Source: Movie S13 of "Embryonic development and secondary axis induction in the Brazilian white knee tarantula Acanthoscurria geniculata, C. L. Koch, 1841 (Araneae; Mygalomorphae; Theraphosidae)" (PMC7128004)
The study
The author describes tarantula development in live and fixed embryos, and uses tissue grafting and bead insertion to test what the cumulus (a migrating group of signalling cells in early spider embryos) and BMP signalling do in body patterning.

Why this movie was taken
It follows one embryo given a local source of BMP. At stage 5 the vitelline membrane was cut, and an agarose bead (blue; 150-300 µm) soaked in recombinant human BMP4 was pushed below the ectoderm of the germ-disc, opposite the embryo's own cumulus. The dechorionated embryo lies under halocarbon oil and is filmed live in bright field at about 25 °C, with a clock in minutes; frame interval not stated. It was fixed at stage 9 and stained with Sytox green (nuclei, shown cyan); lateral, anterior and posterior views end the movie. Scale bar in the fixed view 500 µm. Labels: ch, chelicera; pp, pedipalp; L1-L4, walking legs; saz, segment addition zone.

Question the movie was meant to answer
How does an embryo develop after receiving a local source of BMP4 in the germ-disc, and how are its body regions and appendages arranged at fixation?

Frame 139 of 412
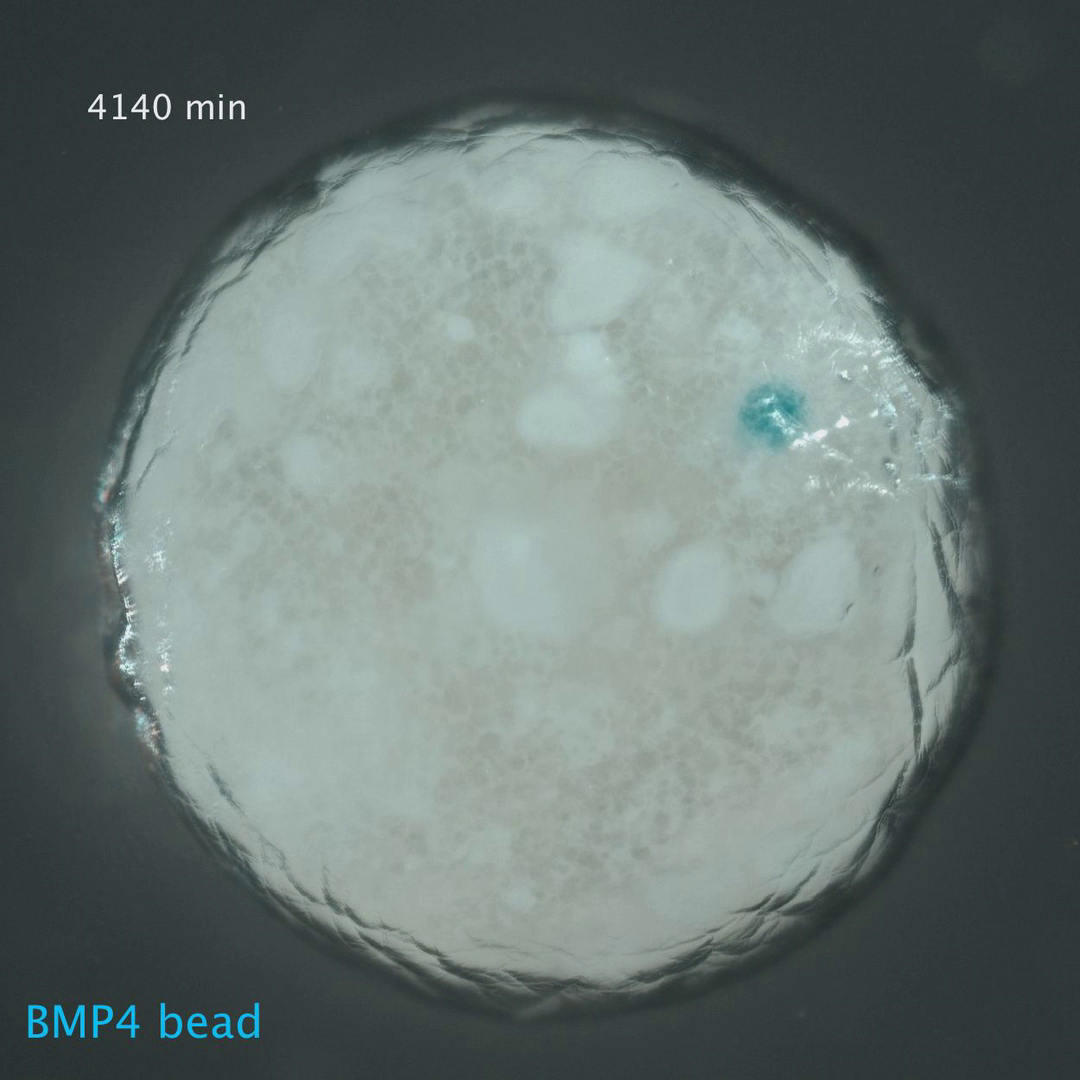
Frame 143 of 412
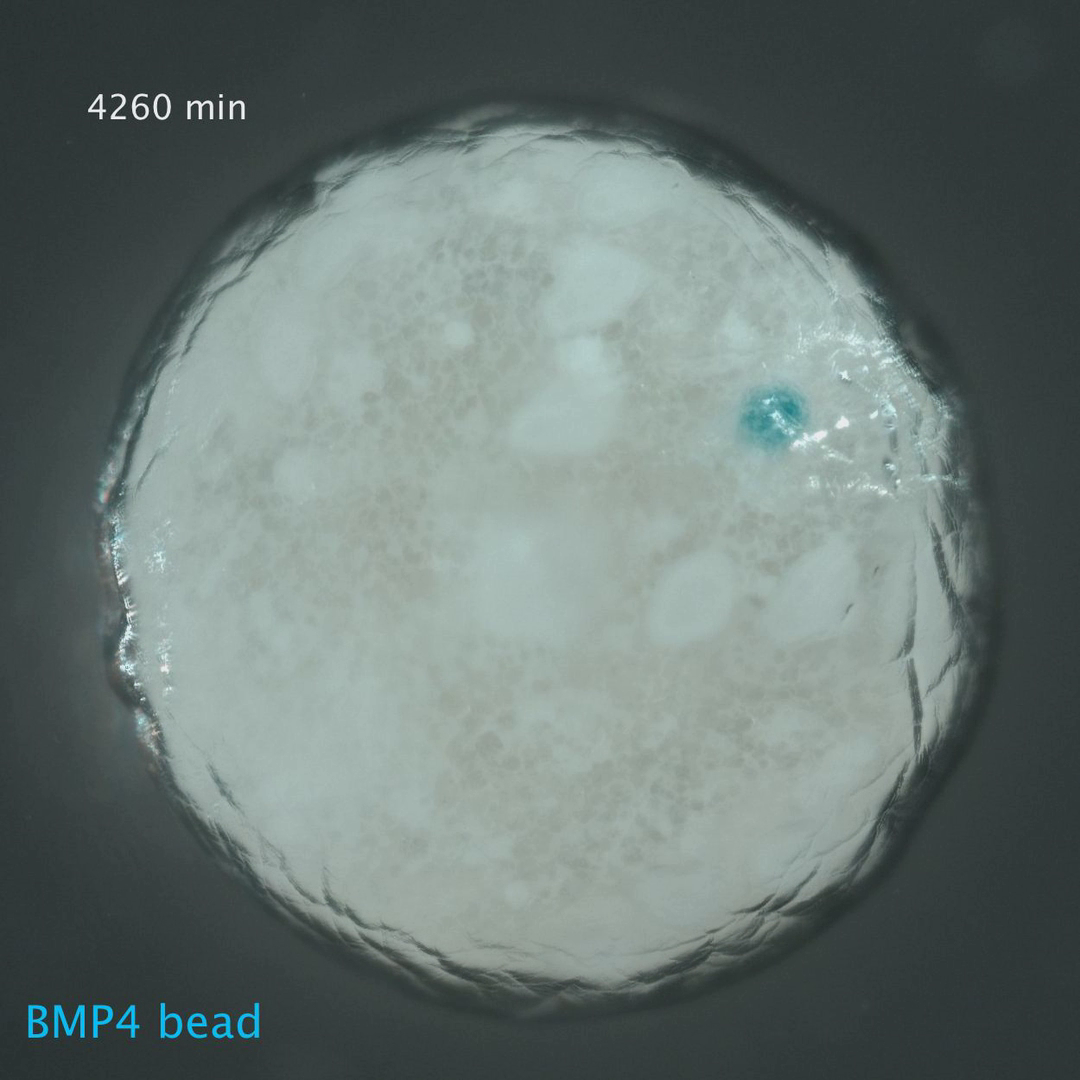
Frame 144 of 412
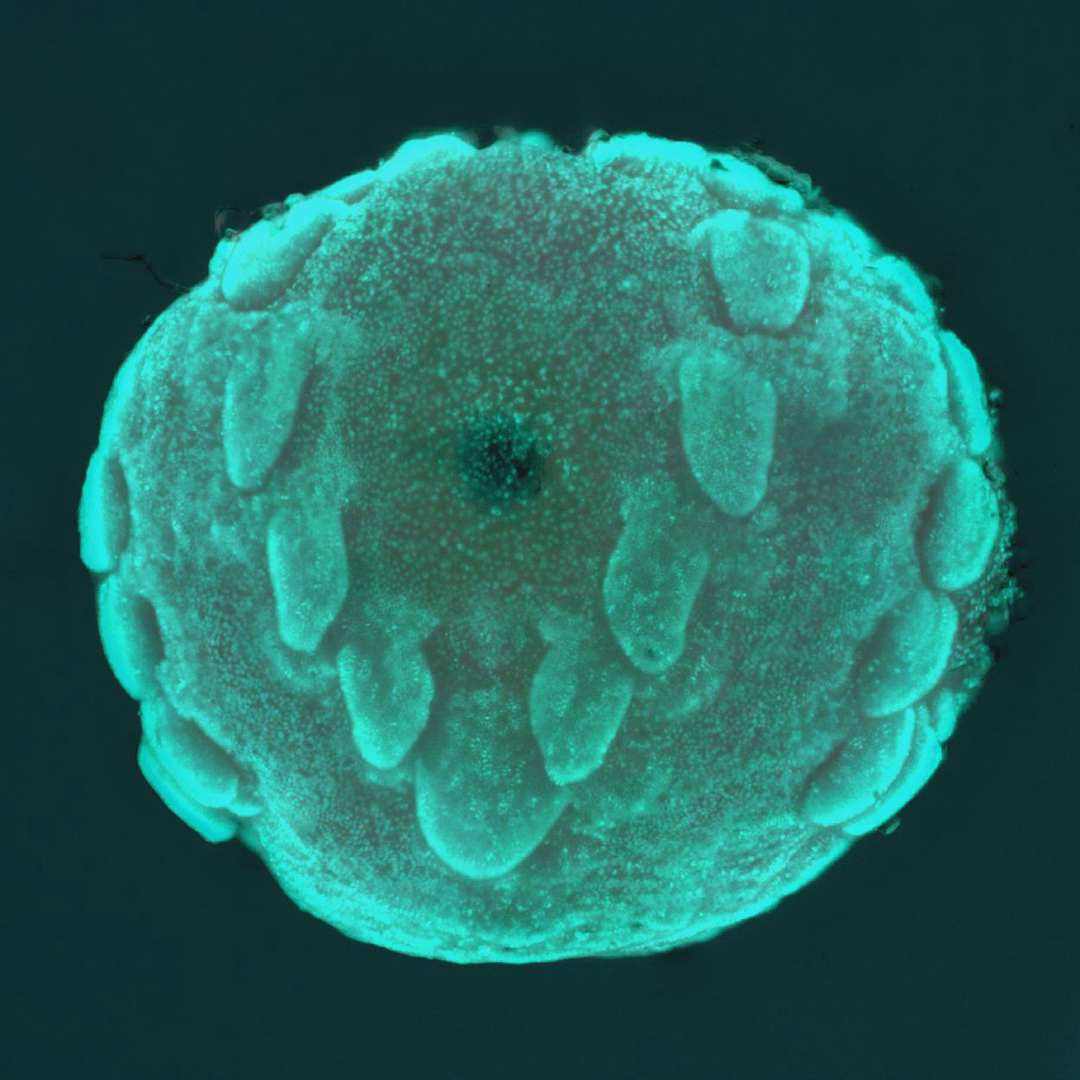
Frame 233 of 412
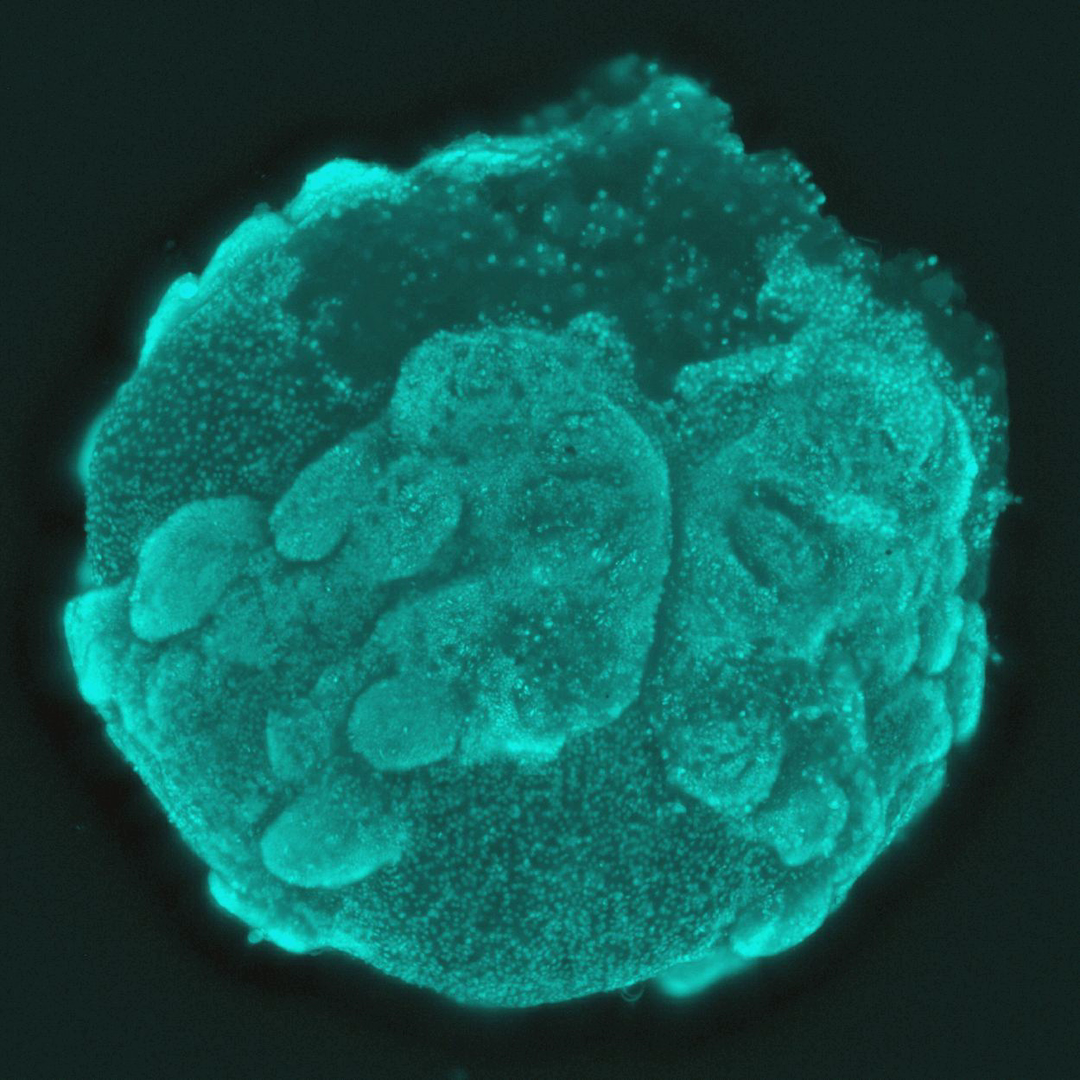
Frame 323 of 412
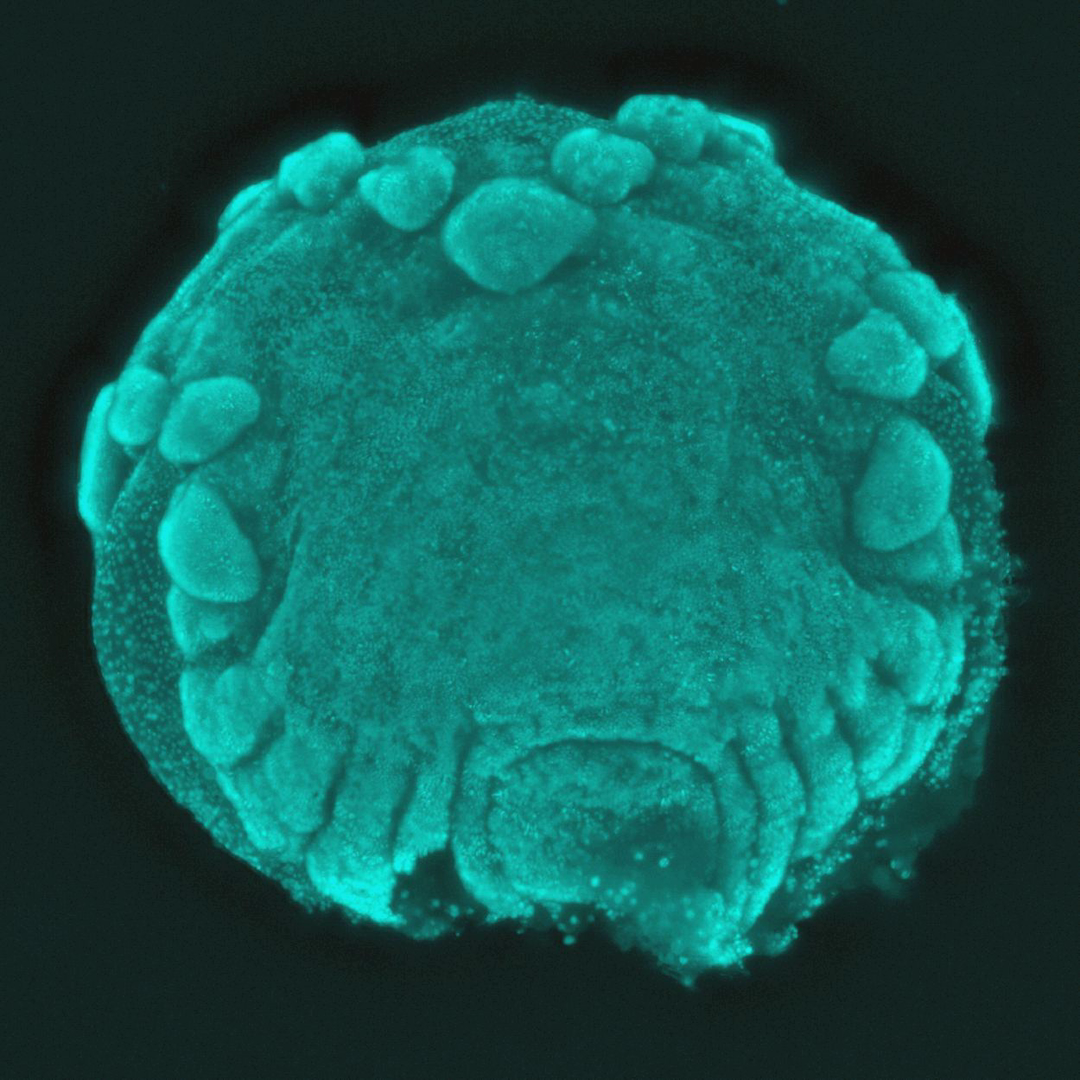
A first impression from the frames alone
One BMP4 bead is followed by a partial twin: two heads and four limb rows, but one fused L4, one opisthosoma and one saz. Seen: the author's labels mark an ectopic dorsal field containing the bead, two stomodaea, four chelicerae, four L3, two outer L4, one fused L4, one opisthosoma and one saz. The limb layout around the bead already exists in the last live frames. Known: spider BMP from the cumulus makes ectoderm dorsal. Inference: a single ligand, without cumulus cells, can probably induce enough dorsal fate to split the prosoma. The abrupt end of twinning at L4 suggests that posterior disc tissue is out of range, resistant, or patterned independently of this BMP source.

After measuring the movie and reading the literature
BMP4 bead splits tarantula front body in two
A tarantula embryo given one bead of the signal protein BMP4 grew two heads and four rows of limbs that converge on one shared fourth leg and a single abdomen, which is the result its author already reports with controls.

What could not be tested comes first: there is one BMP4-bead movie, so the observation is one embryo, and why its twinning closes at L4 was tested neither here nor in the paper. My one pixel test of dorsal fate, nuclear-peak density, came out with the wrong sign and also failed on natural dorsal tissue, so 'dorsal' rests on the author's label and on pMad in sister embryos.

The observation itself is real. The stained embryo has two head lobes, each with a stomodaeum, and four limb rows. The inner rows flank a field holding the bead, carry paired L1, L2 and L3, and meet in one broad median L4; behind lies one opisthosoma with one segment addition zone. The same V of buds is visible live, with one blurred patch at its apex. The bead hardly moves and the only large breaks are changes of view.

One detail needs correcting. Twinning does not stop abruptly at L4. The projected inner-row gap falls from about 1170-1270 um at L1 to 910-1015 at L2, 500-570 at L3 and zero at L4. At low thresholds the buds merge, and the surface is curved, so only the narrowing is safe.

The main inference, that a ligand without cumulus cells can split the prosoma, is right and is the paper's own conclusion. BMP4 beads gave twins in 85% of 40 embryos, BSA beads in 0 of 38; pMad appeared around 16 of 32 BMP4 beads and 0 of 29 BSA beads (Fig. 9). The paper describes this embryo as almost fully duplicated in the prosoma with only the central part of L4 fused, and Fig. 10c draws the process.

For the single posterior I favour a small field plus later growth from one shared posterior zone; this is inference. Imperfect cumulus grafts also give fused L4 and one normal-looking opisthosoma, so the pattern is not peculiar to beads. L4 is not a fixed stop: Fig. 9e' has two separate inner l4 and, behind them, segment-like tissue, whereas 9i and 9j show fused l4. Range and partial resistance remain possible. In Parasteatoda a cumulus kept at the disc centre opens a dorsal field there, against blanket resistance.

Normal embryos in S7 and S9 show no inner rows on visible sides; the grafted embryo in S12 is a more complete twin. Cumulus-graft and ablation twins are known in other spiders, and a later review states that ectopic BMP suffices. The finding is genuine and already published.

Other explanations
1) Wound or bead alone: against, 0 of 38 BSA beads through the same cut twinned; about 2%. Laser removal of disc regions can partly duplicate axes in Parasteatoda, so mechanical splitting is real in spiders, but the control argues against it. 2) Posterior disc tissue resistant to BMP: a strict stop at L4 is contradicted by Fig. 9e' (1 embryo); cumulus grafts can duplicate opisthosomata, by the author's account, and ptc knockdown opens a dorsal field at the disc centre in Parasteatoda; partial resistance is not excluded; about 12%. 3) Ligand range alone: compatible with fusion at about 900 um from the bead, but final distances after germ-band growth say little about range at stage 5; about 15%. 4) Independent later posterior growth from the saz: part of my explanation, and the paper's background. 5) Two L4 buds merging late by crowding: not excluded, blurred; about 10% as sole cause. 6) Spontaneous twinning: none in more than 100 unmanipulated embryos of a grafted cocoon; under 1%.

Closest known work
PMC7128004 (source, opened): identical; reports this embryo, controls, pMad and schematic. Nothing is left as new except rough gap measurements from one embryo. PMC7128006 (Oda et al. 2019, opened in passages): cumulus grafts in Hasarius give Siamese twins, and laser-treated Parasteatoda have axes duplicated through O1; differs in using cells or ablation, not ligand. PMC5574703 (Ets4, opened in passages): cumulus as BMP source, ectopic central dorsal field after ptc knockdown; no bead. PMC9574639 (review, opened in passages): states that ectopic BMP activation in the germ disc suffices for a secondary axis via an ectopic dorsal field. Holm 1952, known only through these papers (not opened): varied cumulus-graft twins.

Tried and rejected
Nuclear-peak density as a test of dorsal fate: wrong sign and failed on natural dorsal tissue too. Limb segmentation at low thresholds: buds merge. Following L4 fusion live: apex out of focus. Abrupt end of twinning at L4: rejected as a description, the gap narrows from L1 onward; my earlier word 'steady' was too strong. Frame artefacts: only the three view changes. Searches for other bead-BMP arthropod work found none beyond the source.

